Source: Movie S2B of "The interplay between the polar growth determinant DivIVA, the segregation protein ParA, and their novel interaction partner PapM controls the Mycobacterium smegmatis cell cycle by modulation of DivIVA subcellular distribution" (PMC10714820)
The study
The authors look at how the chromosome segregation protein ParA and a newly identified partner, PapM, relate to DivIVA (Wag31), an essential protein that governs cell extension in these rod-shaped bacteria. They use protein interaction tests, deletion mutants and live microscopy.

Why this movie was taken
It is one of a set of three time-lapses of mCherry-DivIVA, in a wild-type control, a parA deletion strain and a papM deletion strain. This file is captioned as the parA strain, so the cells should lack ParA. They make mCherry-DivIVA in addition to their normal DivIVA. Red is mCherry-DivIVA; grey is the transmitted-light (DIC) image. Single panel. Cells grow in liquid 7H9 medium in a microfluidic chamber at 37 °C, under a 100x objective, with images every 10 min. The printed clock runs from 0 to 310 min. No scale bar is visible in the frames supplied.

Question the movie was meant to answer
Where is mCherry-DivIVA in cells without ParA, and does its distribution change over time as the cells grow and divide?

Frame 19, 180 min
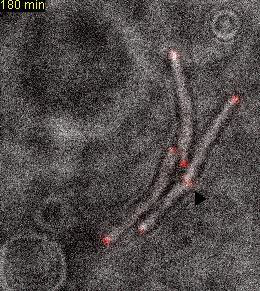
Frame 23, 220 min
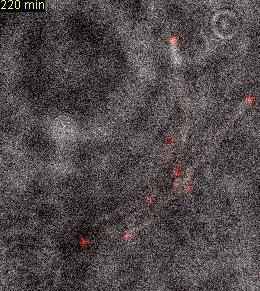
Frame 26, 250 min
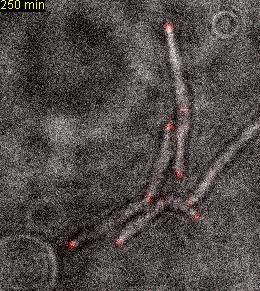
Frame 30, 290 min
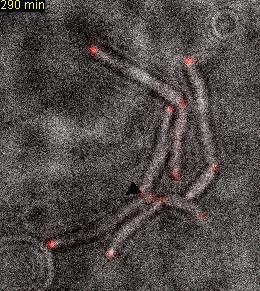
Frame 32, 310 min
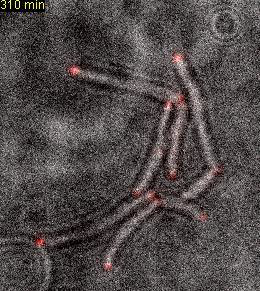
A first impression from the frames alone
A new pole that had inherited DivIVA loses its visible scaffold as the cell gains an internal site. Seen: this new pole carries mCherry-DivIVA from about 220 to 260 min, fades between 260 and 280 min, and stays near background to 310 min, although its end is sharply outlined and nearby spots stay bright. The fade coincides with the first clear internal spot in the same cell. Known: DivIVA is essential for tip extension and normally stays at poles once placed. Inference: the inherited cluster was faint from the start, so it may have been too small to be stable, or the internal site may have outcompeted it for subunits. The short segment between this pole and the internal site changes little in length (roughly 0-10% from 280 to 310 min), which is too close to error to say whether growth there stopped. ParA could help stabilise small polar clusters, but this is one cell and normal DivIVA is unlabelled.

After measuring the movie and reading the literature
One new bacterial pole loses its DivIVA spot
In one cell without ParA (1 of 4 new poles followed), a pole freshly made by division loses its faint spot of the growth-organising protein DivIVA over about 30 minutes while an internal spot brightens, but a tilt out of focus cannot be excluded.

The deciding tests cannot be run here: no z-stack, no raw red channel, no frames after 310 min, and one movie of the strain. What follows concerns 1 of 4 new poles.

DivIVA (Wag31) marks the growing tips of mycobacteria. At division it gathers at the septum and each daughter inherits some at its new pole. In wild-type M. smegmatis new-pole Wag31 then rises over a few hours. The claim is that one new pole in a cell lacking ParA does the reverse.

The fade is there in the pixels. The septal spot splits at frame 23 (220 min) into two new-pole spots. The upper daughter's holds about 24 units at frames 24-25, falls to about 16 at frames 26-27, and is 2-6 from frame 28 on; spot-free cell body reaches 4-7 at its 95th percentile. The sister pole, 20 pixels away, stays at 31-37. The pole is not clipped, and a synthetic spot of the earlier size survives re-compression, although a half-size spot becomes marginal at the harshest setting. The cell's internal spot rises from 8 to 35 over frames 26-30.

What the fade means is open. The cell moves throughout, and swings between frames 26 and 28. Later its old pole and internal spot also lose signal. In the first cell an old-pole spot dimmed by some 70% and recovered, so reversible dimming, probably from height, occurs in this chamber. That dip never reached background, and the present one does not recover within five frames. I give real loss about 45% and focus 35-40%.

The internal site lies at 0.26-0.28 of cell length from the dark pole, against 0.37-0.45 in three other cells. In C. glutamicum, cells with Wag31 at one pole often place the septum towards the empty pole. This is one cell and an analogy; tilt would also distort the chord, and a cell with a bright new pole already reaches 0.37. Growth of the dark pole could not be measured. Competition by the internal site is untested: the 3 other new poles stayed visible, though one fell by 45%. ParA's role cannot be judged. No clear repeat was found in the wild-type or papM movies, inspected incompletely.

The source paper reports greater old/new asymmetry and slower pole establishment without ParA. It does not report or plot loss from a new pole, and its Fig 5 shows no cell with a dark new pole, so the event is at best rare. My searches found no such report; they covered only titles and abstracts of open papers.

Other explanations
1. Out-of-focus pole after the cell moved or tilted (about 35-40%). For: between frames 26 and 28 the cell swings and its end leaves the crossing with the lower daughter. In frames 28-32 the same cell's old pole drops 92 to 53 while its DIC tip brightens from 69 to 143 (partly clipping, 20% saturated), and its internal site drops 35 to 23. In cell 1 an old-pole spot fell from 50 to 14 (frames 17-20) and then recovered to 30-80. Against: that dip never reached background and lasted about three frames; the dark end is sharply outlined.
2. Wrong assignment: spot A belonged to the cell crossing there (about 10%). For: A sits at the crossing in frames 24-27, and its position jumps about 11 px between frames 23 and 24. Against: the septal spot splits into A and B at frame 23, and A then lies at the end of the upper daughter.
3. Compression hiding a partly dimmed spot (about 5% alone): at quality 50 a half-size spot is marginal; a full-size one is seen. It could add to rival 1.
4. Bleaching: against, since neighbouring spots persist.
5. Competition by the internal site, as the cause of a real loss: timing is compatible, but 3 of 3 other new poles stayed visible, two of them (B and C) in cells with an internal site measured. C did fall by 45%. Untested.

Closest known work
Nearest: PMC6978421 (passages read). In wild-type M. smegmatis, Wag31-GFP at new poles starts at about 10% of its final level and gradually rises (time constant about 2.4 h), partly by moving from the old pole. Same protein and pole, opposite direction. Its Fig 5b averages sister poles, so a single failing pole would be hidden. Left as possibly new: a fall at one new pole, in 1 cell.
PMC12393619 preprint (passages read): in C. glutamicum, Wag31 variants make cells with Wag31 at one pole, with the septum often misplaced towards the Wag31-free pole (0.75-0.8). Similar geometry; differs in species and in using altered proteins, and loss over time from a pole is not what the passages describe.
PMC9878328 (passages read): 11% of wild-type wag31 cells show no new-pole elongation in 1.5 h, about 65% in L34A; growth, not loss of the spot.
PMC6644302 (passages read): DivIVA foci mark and precede rod outgrowth.
PMC10714820 (source, read): bulk old/new asymmetry without ParA.

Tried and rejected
Clipping of red at this pole: rejected. Compression erasing a full-size spot: rejected by injection; a partly dimmed spot is not excluded. Global bleaching or gain change: rejected. Growth arrest at the dark pole: the end could not be traced reliably, dropped. Segment width near the dark end (FWHM about 10 px) was measured without a comparison cell, so it says nothing on focus. First old-pole tracking used montage coordinates and lost its targets; redone in a check. Tracker endings in wild type and papM: those checked by eye were spots that had moved.

